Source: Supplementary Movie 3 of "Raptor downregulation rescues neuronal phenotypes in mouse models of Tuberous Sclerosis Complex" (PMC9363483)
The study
The authors use mouse models of Tuberous Sclerosis Complex, in which loss of Tsc1 removes a brake on mTORC1 signalling. They genetically lower Raptor (a component of mTORC1) or Rictor (a component of mTORC2) and examine signalling, cells, brains and neuronal activity.

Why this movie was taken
It is one of a set comparing spontaneous activity between genotypes. This one is a primary hippocampal culture from a newborn (P0-1) Tsc1fl/fl;Rptorwt/fl;Emx1-Cre+ mouse: Cre deletes both copies of Tsc1 and one of Rptor (82.9% of cultured neurons expressed a Cre reporter). Neurons carry the calcium indicator jRGECO1a (AAV, synapsin promoter, added on day 2 in vitro), shown in grey, brighter when calcium rises. Single panel, widefield, 10x objective, imaged on day 14 at 8.91 frames per second. The description gives 32 s at 20 fps, probably playback time; about half of the file's 650 frames are repeats, so the real time span is unsure. No clock is printed. Scale bar 250 µm.

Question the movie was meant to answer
What spontaneous calcium activity, in single neurons and across the field, does a culture of this genotype show?

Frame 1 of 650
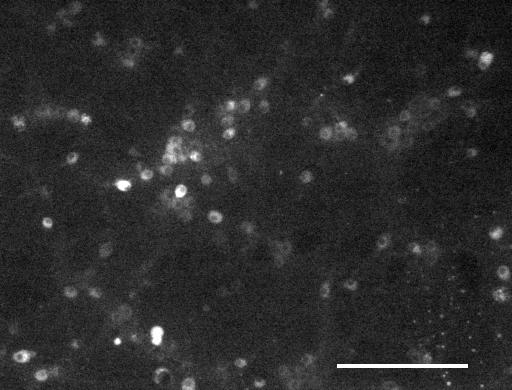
These are hippocampal neurons from a newborn mouse, two weeks in culture, by which age such neurons have usually formed synapses and fire spontaneously. Action potentials open voltage-gated calcium channels, and calcium entering the soma brightens jRGECO1a within tens of milliseconds; pumps and buffers then clear it more slowly. Recurrent glutamatergic excitation can recruit many cells into a shared burst, while GABAergic interneurons restrain it. Emx1-Cre acts mainly in the excitatory lineage, whereas the synapsin promoter can drive the indicator in both neuron types, so a given cell's genotype cannot be read here. Without Tsc1, mTORC1 runs unchecked, and in other Tsc1-deficient networks this raises excitability; losing one Rptor copy should lower mTORC1 signalling. The movie probes what firing remains, cell by cell and network-wide.

At this moment the network appears to be between collective events: most somata are dim, and neurites barely stand out from the background. Many somata are rings around a darker centre, as expected for an indicator largely excluded from the nucleus. Neurons lie scattered or in loose clusters, with neighbours differing in brightness. The few very bright somata may be firing, expressing more indicator, or carrying high calcium because they are unhealthy; only change over time can separate these.

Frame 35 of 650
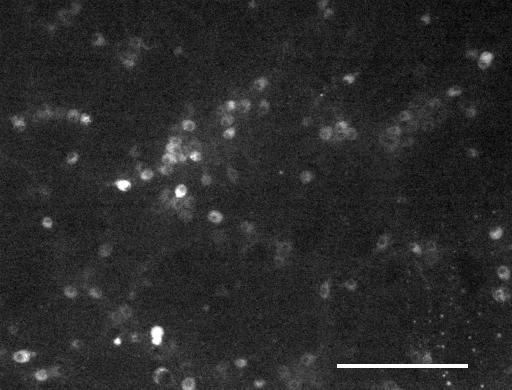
The network stays quiet: no soma visibly flares and decays, and no cluster brightens together, over what is probably two to four seconds given the repeated frames. Calcium is not quite flat, however. A minority of somata, most clearly the lower of two fairly bright isolated neurons left of the dense cluster, drift slowly down, so these cells are probably still clearing calcium from a burst that ended before the recording began. Any firing now is too sparse, or too small against the noise, to raise somatic calcium detectably. The pause could reflect weak excitatory drive, inhibition, or recovery from that earlier activity, and calcium alone cannot choose among these.

The brightest somata, including the two beside the dense cluster, stay bright throughout. jRGECO1a signals from brief firing usually halve in about 0.4 seconds [PMC4846379], so a single transient is an unlikely explanation. High indicator expression or lastingly raised calcium, perhaps in stressed cells, fits better, although their centres are at the display limit and could hide changes. A lull this short says little about how Raptor reduction affects excitability.

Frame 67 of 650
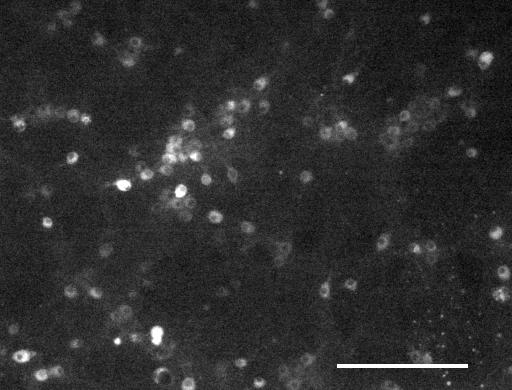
The network fires a collective burst. Within about five movie frames of the lull, roughly a quarter to half a second, somata in every cluster and many isolated neurons brighten together, and neurites emerge between them. Such a near-synchronous rise fits recurrent glutamatergic excitation recruiting connected neurons, each opening voltage-gated calcium channels; no starting site or travelling front is resolved. Neurite brightening suggests that calcium rose in the processes too, although widefield blur adds to the haze around clusters.

The signal then falls over one to three seconds, quickest at first, as firing wanes and calcium is cleared. Inhibition, synaptic depression or potassium currents could end the burst. Recovery is uneven: a small round neuron below the dense cluster brightens further while neighbours fade, perhaps through prolonged firing or slow clearance.

The very bright soma beneath that cluster also seems to join in, so not all such cells are inert; the brightest pair shows no clear change, possibly saturated. Synchronous bursting thus persists in this genotype, but is common in cultures and is not itself evidence of hyperexcitability.

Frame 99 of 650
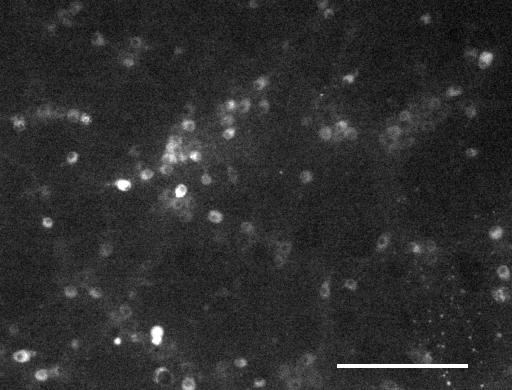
The network is recovering from the burst: calcium keeps falling in most responding neurons, and no second collective rise appears over roughly two to four seconds. The decline is gradual and levels off towards the end, as expected once synchronous firing has stopped and pumps, exchangers and buffers bring calcium down, with indicator unbinding adding to the tail. Sparse firing could continue below detection.

The small round neuron below the dense cluster, which had outlasted its neighbours, now dims too, so its rise was a transient, probably from longer firing or slower clearance, rather than lasting calcium overload. The spindle-shaped neuron beside it and several ring-shaped somata in outlying clusters also fade, and the neurite haze thins.

The core of the dense cluster and the brightest somata stay well above their neighbours. Their persistence through both burst and recovery favours high indicator expression or a raised calcium baseline over burst-driven calcium. One burst followed by a pause cannot yet give a burst rate for this genotype.

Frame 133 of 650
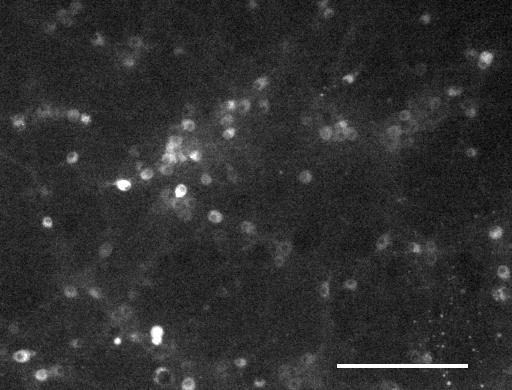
The network fires a second collective burst, ending the pause. Within about six movie frames of the last note, somata in the dense cluster, the looser outlying clusters and several isolated neurons brighten together, with neurite haze between them. Recruitment across such distances again fits shared synaptic excitation, and no starting site is resolved. Processes rise to about two fifths of their first-burst height and only about a third of somata respond clearly, so most cells probably fired few spikes, perhaps because synapses or potassium currents had not fully recovered, though indicator brightness does not count spikes.

Calcium then falls over roughly one to two seconds. The ring-shaped neuron leading from the dense cluster toward a dimmer group brightens and fades with the others, while the small round neuron that outlasted the first burst barely changes, so participation varies between events.

The two onsets lie about 65 movie frames apart, roughly 3.5 to 7 seconds, but one interval does not establish a rhythm. In the very last frames, process calcium rises again around the dense cluster, the large right-hand cluster and the lower-left neurons, so another, apparently smaller event is starting. I count such small events separately from bursts.

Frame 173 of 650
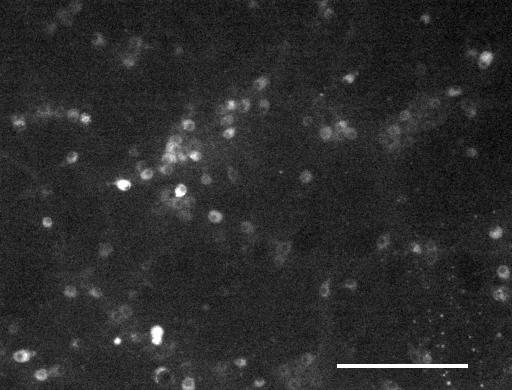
The network completes a small event carried mainly by processes, then settles. Process calcium peaks one or two frames after the last note, at roughly a fifth of the first burst's height, and is back near baseline about 12 frames later. The rise follows the same layout as the bursts, around the dense cluster, the large right-hand cluster and the lower-left neurons, so it is a real partial network event and not the tail of the second burst. Fewer than one soma in ten responds clearly. The lower of the two fairly bright isolated neurons left of the dense cluster is one of them, brightening sharply, whereas the upper one does not respond.

Small events would be expected if recently used synapses were still depressed or inhibition limited recruitment, but calcium cannot tell these apart. The responding neuron may simply receive more of the shared input or fire more readily.

Calcium then drifts down for the rest of the interval, about two to four seconds. The ring-shaped neuron leading away from the dense cluster and the dimmer group beyond it dim, and the dense cluster's core hardly responds. The pause resembles the one after the first burst, suggesting intermittent activity, but not yet a regular rhythm.

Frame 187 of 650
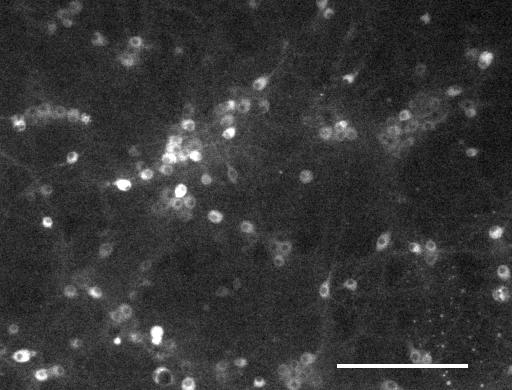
The network fires a third collective burst, stronger and broader than the second. Within about two movie frames of the lull, calcium rises in neurites and somata of every cluster, again without a resolved starting site. The neurite mesh is brightest early and has largely faded by the end, whereas many somata stay raised. Thin processes have more membrane per volume, so calcium probably enters and clears faster there; fading haze also makes somata stand out.

Recruitment reaches neurons that were barely visible, including the spindle-shaped cell beside the dense cluster and the group at the end of the chain leading away from it. The small event before this pause involved little somatic firing, so synapses may have had time to recover, allowing fuller recruitment. The bright soma beneath the cluster joins in again; the brightest pair shows no clear change, but its centre is at the display limit.

Burst onsets now fall about 65 and 75 movie frames apart, roughly 3.5 to 8.5 seconds. Two similar intervals hint at regularity, although the small event falls between them.

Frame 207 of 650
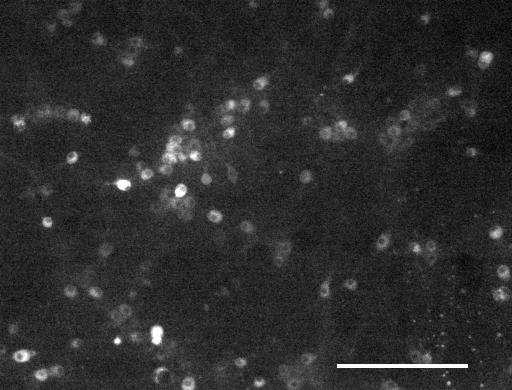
The network is coming out of its third burst. Over roughly one to two seconds, calcium falls in most somata and the remaining neurite signal nearly disappears, with no new collective rise. The decline is smooth and occurs in every cluster, which suggests that synchronous firing has largely stopped and that pumps, exchangers and buffers now dominate, although sparse spikes could be hidden in the tail.

The three neurons at the end of the chain lose their sharp rings and become faint patches as cytoplasmic signal drops, and the spindle-shaped neuron sinks back toward background. Its small round neighbour stays nearly level, again outlasting the cells around it, as after the first burst. This repetition favours a lasting property of that cell, such as slow calcium clearance, strong buffering or prolonged firing, over chance.

The bright soma beneath the dense cluster dims modestly, supporting its participation, while the brightest pair remains essentially unchanged.

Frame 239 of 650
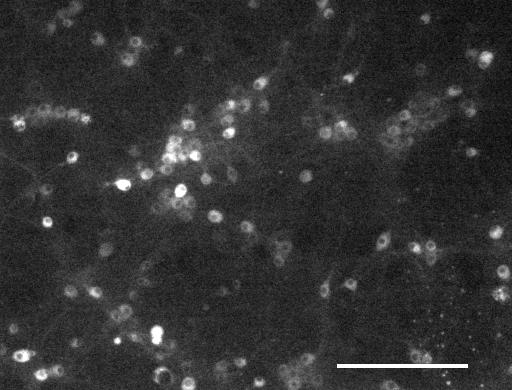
The network fires a fourth collective burst. Calcium first keeps falling to a quiet baseline, then within about five movie frames (roughly a quarter to half a second) somata in every cluster and neurites across the field brighten together, with no resolved starting site. Long processes stand out at the peak, then fade over about ten frames, while many somata stay raised. This repeats the fast-neurite, slower-soma pattern of the third burst and supports quicker calcium clearance in thin processes.

The ring-shaped neuron on the chain and the group at its end are recruited again. The small round neuron barely responds at onset but then brightens clearly as others fade, and is still bright when the interval ends, hinting at delayed or prolonged firing.

This burst follows the third by only about 50 movie frames, roughly 3 to 6 seconds, yet is broad and strong. That weakens my suggestion that a long pause explains fuller recruitment, and the bursting now looks recurrent but irregular.

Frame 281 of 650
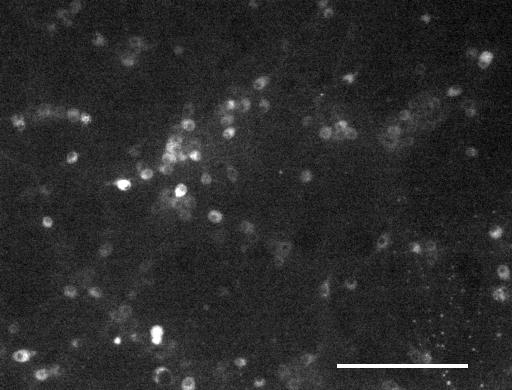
The network is recovering from its fourth burst, and no new collective rise interrupts the decline over roughly two to five seconds. Calcium falls fastest in the first half and then levels off, as expected when synchronous firing has stopped and pumps, exchangers and buffers take over, with indicator unbinding shaping the tail. The neurite of the isolated neuron left of the dense cluster fades early, while its soma dims more slowly, again consistent with quicker clearance in thin processes. The ring-shaped neuron on the chain, the group at its end and the row of somata at the left edge lose their sharp rings.

Two fairly bright isolated neurons left of the dense cluster also dim clearly, so part of their brightness was burst calcium; because they brighten again with each burst, the loss is not simple bleaching. The brightest pair looks unchanged, but its centre is at the display limit and cannot report such changes. The small round neuron holds briefly, then fades, supporting prolonged firing or slow clearance. This pause is not yet longer than the shortest earlier interval, so it does not show that bursting is slowing.

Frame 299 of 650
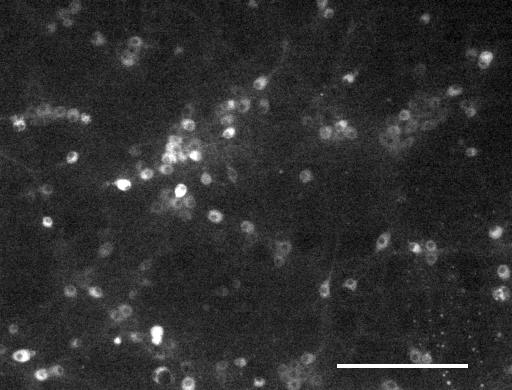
The network fires a fifth collective burst. Within three movie frames of the lull, neurites across the field and somata in every cluster brighten together, again too fast to resolve a starting site. The neurite mesh peaks in the first few frames and is mostly gone about a second later, while the ring-shaped neurons on the chain and in outlying groups stay raised, repeating the faster rise and fall of calcium in thin processes.

The small round neuron below the dense cluster scarcely changes at onset, then brightens over roughly the next one to two seconds and stays raised as the mesh fades. The isolated neuron to its right rises early and is already dimming. Slow clearance alone would not delay a rise, so later or prolonged firing now seems likelier, perhaps through delayed synaptic drive, though slow somatic calcium build-up remains possible, since this cell climbed late in the first, third and fourth bursts too.

This onset follows the fourth by about 55 to 60 movie frames (roughly 3 to 6.5 seconds), within the earlier range, so bursting is recurrent and moderately variable, without evident slowing.

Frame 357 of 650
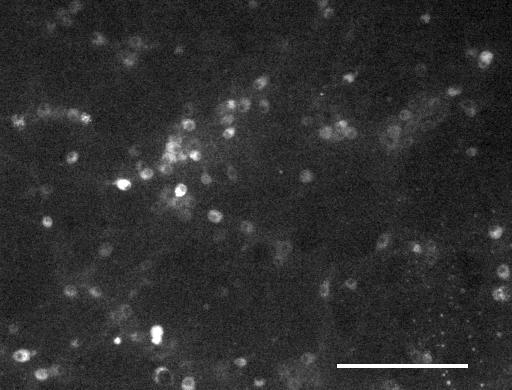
The network recovers from its fifth burst and then produces a small event confined almost entirely to processes. Calcium falls for about the first third of the interval, with most of the loss early, as expected once synchronous firing stops and pumps, exchangers and buffers restore baseline. The ring-shaped neuron on the chain dims early, and the group at its end blurs into a faint patch as cytoplasmic signal drops.

About 20 movie frames into the interval, haze and neurites brighten again around the dense cluster, the large right-hand cluster and the lower-left neurons, to about a fifth of the first burst's height, and fade within about 15 frames. Almost no somata respond clearly; the lower isolated neuron left of the dense cluster brightens modestly, as it did in the earlier small event. Synaptic input or a few spikes reached many processes without driving most somata.

The small round neuron below the dense cluster dims soon after its delayed peak and ignores the small event. That weakens unusually slow clearance as an explanation and suits later or modestly prolonged firing. The bright soma beneath the cluster dims.

In the last frame process signal begins to rise again, faintly and across several clusters, which may be the start of another event.

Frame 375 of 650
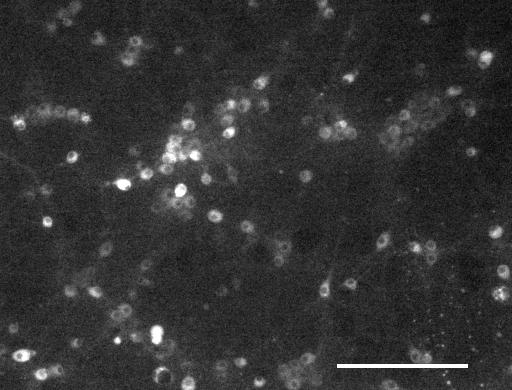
The network fires a sixth collective burst. Within three movie frames of the lull, neurites across the field and somata in every cluster brighten together, again as expected from shared synaptic excitation. The thin-process mesh is brightest at the start and mostly gone 12 to 15 frames later, whereas many somata stay raised; two neurons to the right of the chain also keep calcium signal in their thick proximal processes, consistent with slower clearance where there is more volume per membrane.

The faint rise noted just before was this burst's first frame. Processes near the lower-left neurons did not lead it; those toward the right side of the field were, if anything, slightly ahead, and everything was near its peak one new image later. That is too small a lead to name a starting site.

The small round neuron below the dense cluster again barely changes at onset, then brightens as its spindle-shaped neighbour fades. This repetition makes late or prolonged firing a likely feature of that cell, although slow somatic calcium build-up remains possible.

The interval between bursts, about 75 movie frames (roughly 4 to 8.5 seconds), matches the longest so far, with a small event between, and recruitment remains broad.

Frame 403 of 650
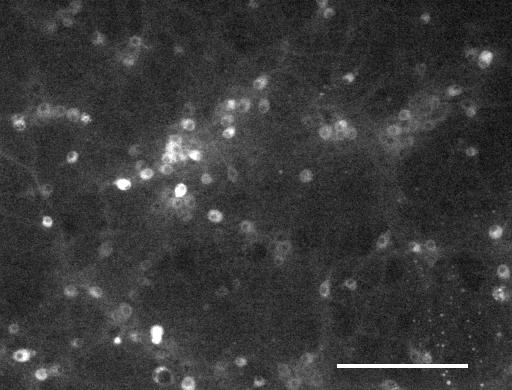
The network appears to begin a seventh collective event after recovering from the sixth. Calcium first falls in most somata, and the two neurons right of the chain lose the signal in their thick proximal processes after the thin mesh had gone, in keeping with slower clearance from larger volumes. Then, within about five movie frames, neurites and haze brighten around the dense cluster, the large right-hand cluster and the lower-left neurons, with no resolved starting site.

Most somata have scarcely risen, so calcium in thin processes seems to lead. Their high membrane-to-volume ratio would let a given influx raise concentration faster, and synaptic entry into dendrites may add to it. Whether somata will follow fully, or this stays a weaker event, is not yet visible. The small round neuron has dimmed and again shows no early rise.

The onset comes about 40 movie frames (roughly 2 to 4.5 seconds) after the last, the shortest interval following the longest. Bursting is therefore clearly irregular, with no sign of progressive slowing.

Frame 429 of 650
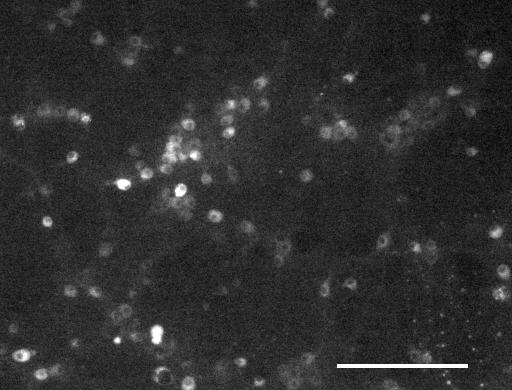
The network completes its seventh collective event, which proves intermediate in strength, and then recovers. Calcium in neurites and haze peaks about two movie frames after the last note, at nearly three fifths of the first burst's height, and halves within about eight more. Somata follow: about six in ten respond clearly, against eight in ten in the strong bursts, but typically by only about a third as much. The ring-shaped neuron on the chain and the group at its end brighten distinctly, then fade over the remaining one to two seconds. Smaller somatic rises suggest that most cells fired fewer spikes, or that more of the signal was synaptic calcium entry into dendrites.

The small round neuron below the dense cluster shows only a small, late rise, far below those in the strong bursts, so its delayed response seems to scale with network drive.

Coming after the shortest interval between bursts, a reduced event fits synapses still depressed or inhibition persisting, but the strong fourth burst also followed a shortish pause, so interval alone does not set burst size. This event still recruits more somata than the second burst did.

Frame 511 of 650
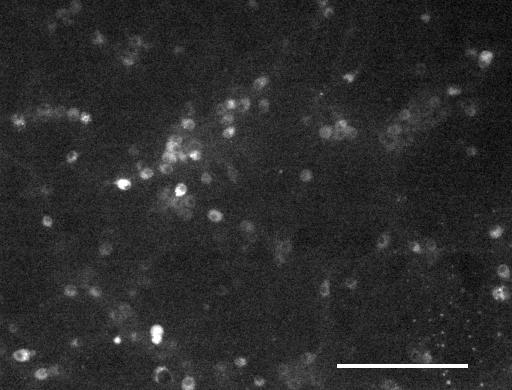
The network stays in its longest pause so far. Calcium settles over roughly 4.5 to 9 seconds, and no collective event is visible, not even a small process-led one of the kind seen earlier. The two isolated neurons left of the dense cluster and the bright soma beneath it lose signal gradually, and the group at the end of the chain blurs into a patch, as expected when pumps and exchangers outpace entry during sparse firing. Part-way through, the whole picture lightens slightly, but cell-free areas lighten equally, so this is not calcium.

About 110 movie frames have passed since the seventh onset, beyond the earlier 40 to 75. A long pause after an event of only intermediate strength argues against simple recovery from depression or potassium currents as the only timer, because modest firing should need little recovery. Chance recruitment or persistent inhibition may contribute. One long gap does not establish slowing.

Processes around the dense cluster and the lower-left neurons are still at baseline as the interval ends, so nothing announces the next event. Even the lower isolated neuron, which responded in both small events, only declines.

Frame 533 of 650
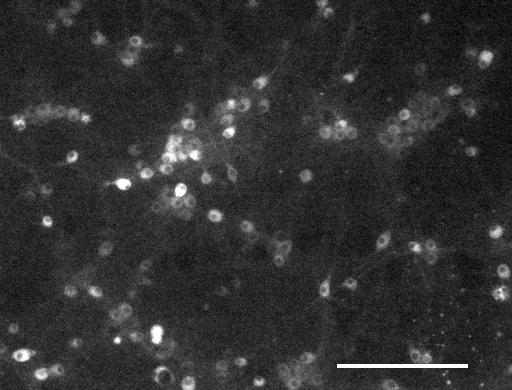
The network ends its longest pause with a strong eighth collective burst. Somata and processes stay near baseline at first, then within about four movie frames neurites across the field and somata in every cluster brighten together, without a resolved starting site. No gradual build-up in processes precedes the rise, so recruitment was abrupt, though sparse asynchronous spikes beforehand remain possible.

The fine mesh is mostly gone about 11 frames after its peak, while the ring-shaped neuron on the chain, the group at its end, and thick proximal processes right of the chain stay raised. The small round neuron this time rises substantially at onset, then keeps climbing to about double that rise as others fade, supporting late or prolonged firing during strong drive.

The onset follows the seventh by about 120 movie frames (roughly 6.5 to 13.5 seconds). About eight in ten somata respond, with somatic rises as large as in the first burst. Such broad recruitment after so long a gap shows that the pause was not lasting loss of excitability, and fits fuller synaptic recovery without proving it.

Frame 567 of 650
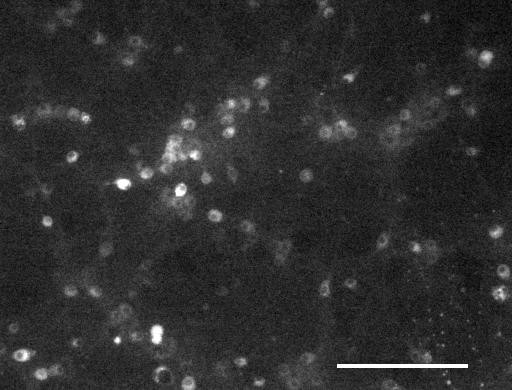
The network is recovering from its eighth burst, with calcium falling over roughly 2 to 4 seconds. Most of the loss comes in the first half. The ring-shaped neuron on the chain dims, the group at its end blurs into a patch, and the thick proximal processes right of the chain lose their signal, as expected once synchronous firing stops and pumps, exchangers and buffers take over. This recovery resembles those after earlier strong bursts, so the long pause beforehand did not visibly alter calcium clearance.

The small round neuron below the dense cluster fades more slowly than its spindle-shaped neighbour, which sinks toward background, again fitting prolonged firing during strong drive, though slow clearance is not excluded.

A few frames before the end the whole picture lightens, cell-free areas included, so that step does not report calcium. In the very last frame, however, processes brighten selectively around the dense cluster, the large right-hand cluster and the lower-left neurons, with little rise in somata yet. This looks like the start of another collective event.

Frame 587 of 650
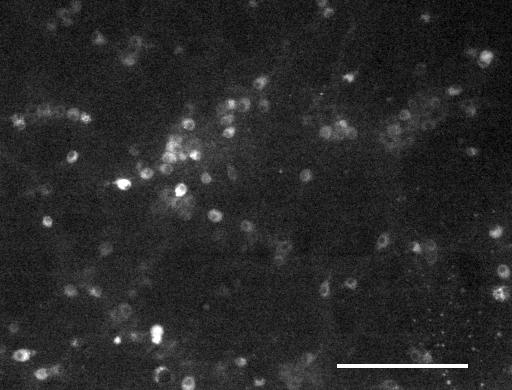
The network produces a ninth collective event, modest and led by processes. Within about three movie frames, calcium rises in neurites and haze around the dense cluster, the large right-hand cluster and the lower-left neurons, to a little over two fifths of the first burst's height, continuing the rise that had just begun. It then falls over the next 10 to 17 frames (roughly 0.5 to 2 seconds).

Fewer than a third of somata respond clearly, and they do so later: the ring-shaped neuron on the chain rises about half as much as in a strong burst, then dims, while the group at its end changes little. The lower isolated neuron left of the dense cluster responds strongly and the upper one not at all. This suggests few spikes per cell, or partly synaptic calcium entry into dendrites. The small round neuron shows no delayed brightening, supporting the idea that its late response needs strong drive.

The onset follows the strong eighth burst by only about 50 movie frames (roughly 2.5 to 5.5 seconds). The ninth closely resembles the second, which also followed a strong burst, and fits residual synaptic depression or inhibition, although the strong fourth burst remains an exception.

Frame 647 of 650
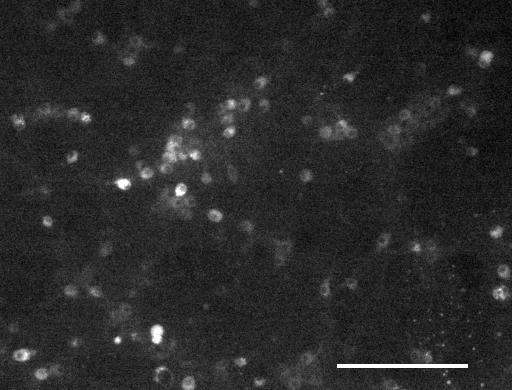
The network relaxes from its ninth event, produces one more small process-led event, and then goes quiet. About 12 movie frames in, calcium rises in processes around the dense cluster and near the lower-left neurons, more slowly than in earlier events and to only about an eighth of the first burst's height, and is gone some ten frames later. Hardly any somata follow, but the lower isolated neuron left of the dense cluster brightens again, as in both earlier small events. The small round neuron does not respond.

Over the remaining roughly 2 to 4 seconds calcium stays low or drifts down: the ring-shaped neuron on the chain is dim, the group at its end blurs into a patch, and the two isolated neurons left of the dense cluster fade, as expected when clearance outpaces sparse firing.

So far this culture has produced nine bursts and three small events, roughly 10 to 20 collective onsets per minute given the uncertain timing, at irregular intervals and with variable recruitment. Synchronous excitation thus persists with Tsc1 lost and one Rptor copy removed. Whether Raptor reduction lowers activity requires matched cultures of the other genotypes.

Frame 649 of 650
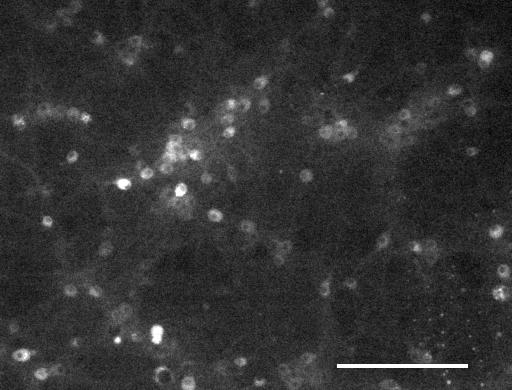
The network begins a tenth collective burst just as the recording stops. Within one or two movie frames (roughly 0.1 to 0.2 s), calcium rises in processes around the dense cluster, the large right-hand cluster and the lower-left neurons, and a long neurite emerges at the left edge. Near-simultaneous brightening across these distances again fits shared synaptic excitation, with no resolved starting site. The rise is already about a third of the first burst's peak, larger than any of the small events.

The ring-shaped neuron on the chain and the group at its end already sharpen slightly, but most somata have barely risen, as expected if thin processes lead. The small round neuron shows no clear change. Whether this becomes a strong, soma-filling burst or stays process-led is not recorded.

The onset follows the ninth by roughly 80 movie frames, about 4.5 to 9 seconds, with a small event between. Ten bursts and three small events make 13 onsets, or roughly 11 to 21 per minute.

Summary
Two-week hippocampal neurons form a recurrently excited network. Shared synaptic drive probably recruits many cells within a few hundred milliseconds. Calcium enters through voltage-gated channels and perhaps synaptic receptors, then pumps, exchangers and buffers clear it over seconds. jRGECO1a reports calcium, not spikes or synaptic currents, so this mechanism is inferred.

The culture begins quiet (frames 1-35), then shows 13 collective onsets. Ten are bursts, near frames 36, 100, 174, 224, 282, 357, 401, 518, 566 and 648. Three are small events confined mostly to processes, near 132, 320 and 599. Intervals between bursts range from about 45 to 120 movie frames (roughly 2.5 to 13 s). Bursts one, three to six and eight recruit about eight in ten somata; the seventh is intermediate (six in ten), the second and ninth modest (about a third), and recording stops during the tenth. Strong recruitment after the longest pause argues against lasting loss of excitability. No starting site is resolved. The centres of the brightest somata are at the display limit, so their silence is uninformative.

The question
The movie answers partly. It clearly shows recurrent, irregular network bursts in this genotype: compare quiet frames 1, 173 and 511 with the broad fifth burst at 299 and the tenth onset at 649. Single neurons differ in size, timing and reliability of response, but no isolated single-cell transients stand out between events; sparse spikes may be missed. Thirteen onsets imply roughly 11 to 21 per minute, nearer 21 if every distinct image is a successive recorded frame. In the paper's companion movies of equal length, two Tsc1-wild-type cultures and one that lost a single Tsc1 copy each show one or two large bursts and some smaller ones, while the culture lacking Tsc1 with Rptor intact shows large bursts that re-fire in long trains. This culture bursts often but in brief, separate events, and is raised for about a third of the time against half in that one and about a tenth in the others. With one field each this suggests partial reduction but cannot establish it; that needs many cultures, including Rictor-reduced ones.

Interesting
1. Calcium in processes peaks about four movie frames after onset and halves in eight to ten, against about nine and sixteen to twenty in somata; the small events stay in processes almost entirely. This could reflect thin-process geometry, or subthreshold synaptic input with few spikes. I am fairly confident of the pattern, less of the cause. Faster imaging with patch recording, and NMDA-receptor or sodium-channel block, would separate these.

2. Neurons read the same event differently. The small round neuron below the dense cluster peaks 16 to 21 frames after onset in all six strong bursts, barely responds to the seventh and ignores the weaker ones; a few others also peak late. The lower isolated neuron left of the dense cluster responds in all 12 completed events, while its upper neighbour follows mainly strong ones. Firing threshold, shared input or calcium build-up could differ. Confidence is good for the pattern, low for the cause. Targeted recording, then staining for Cre reporter and interneuron markers, would test this.

3. Interval alone does not predict burst strength: the third burst is strong 42 frames after a small event and the fourth 50 frames after a strong burst, whereas the ninth is modest 48 frames after one. Recovery from synaptic depression may combine with inhibition or chance recruitment. Confidence is low with 13 events. Longer recordings, GABA-A block and paired stimulation at set delays would help.

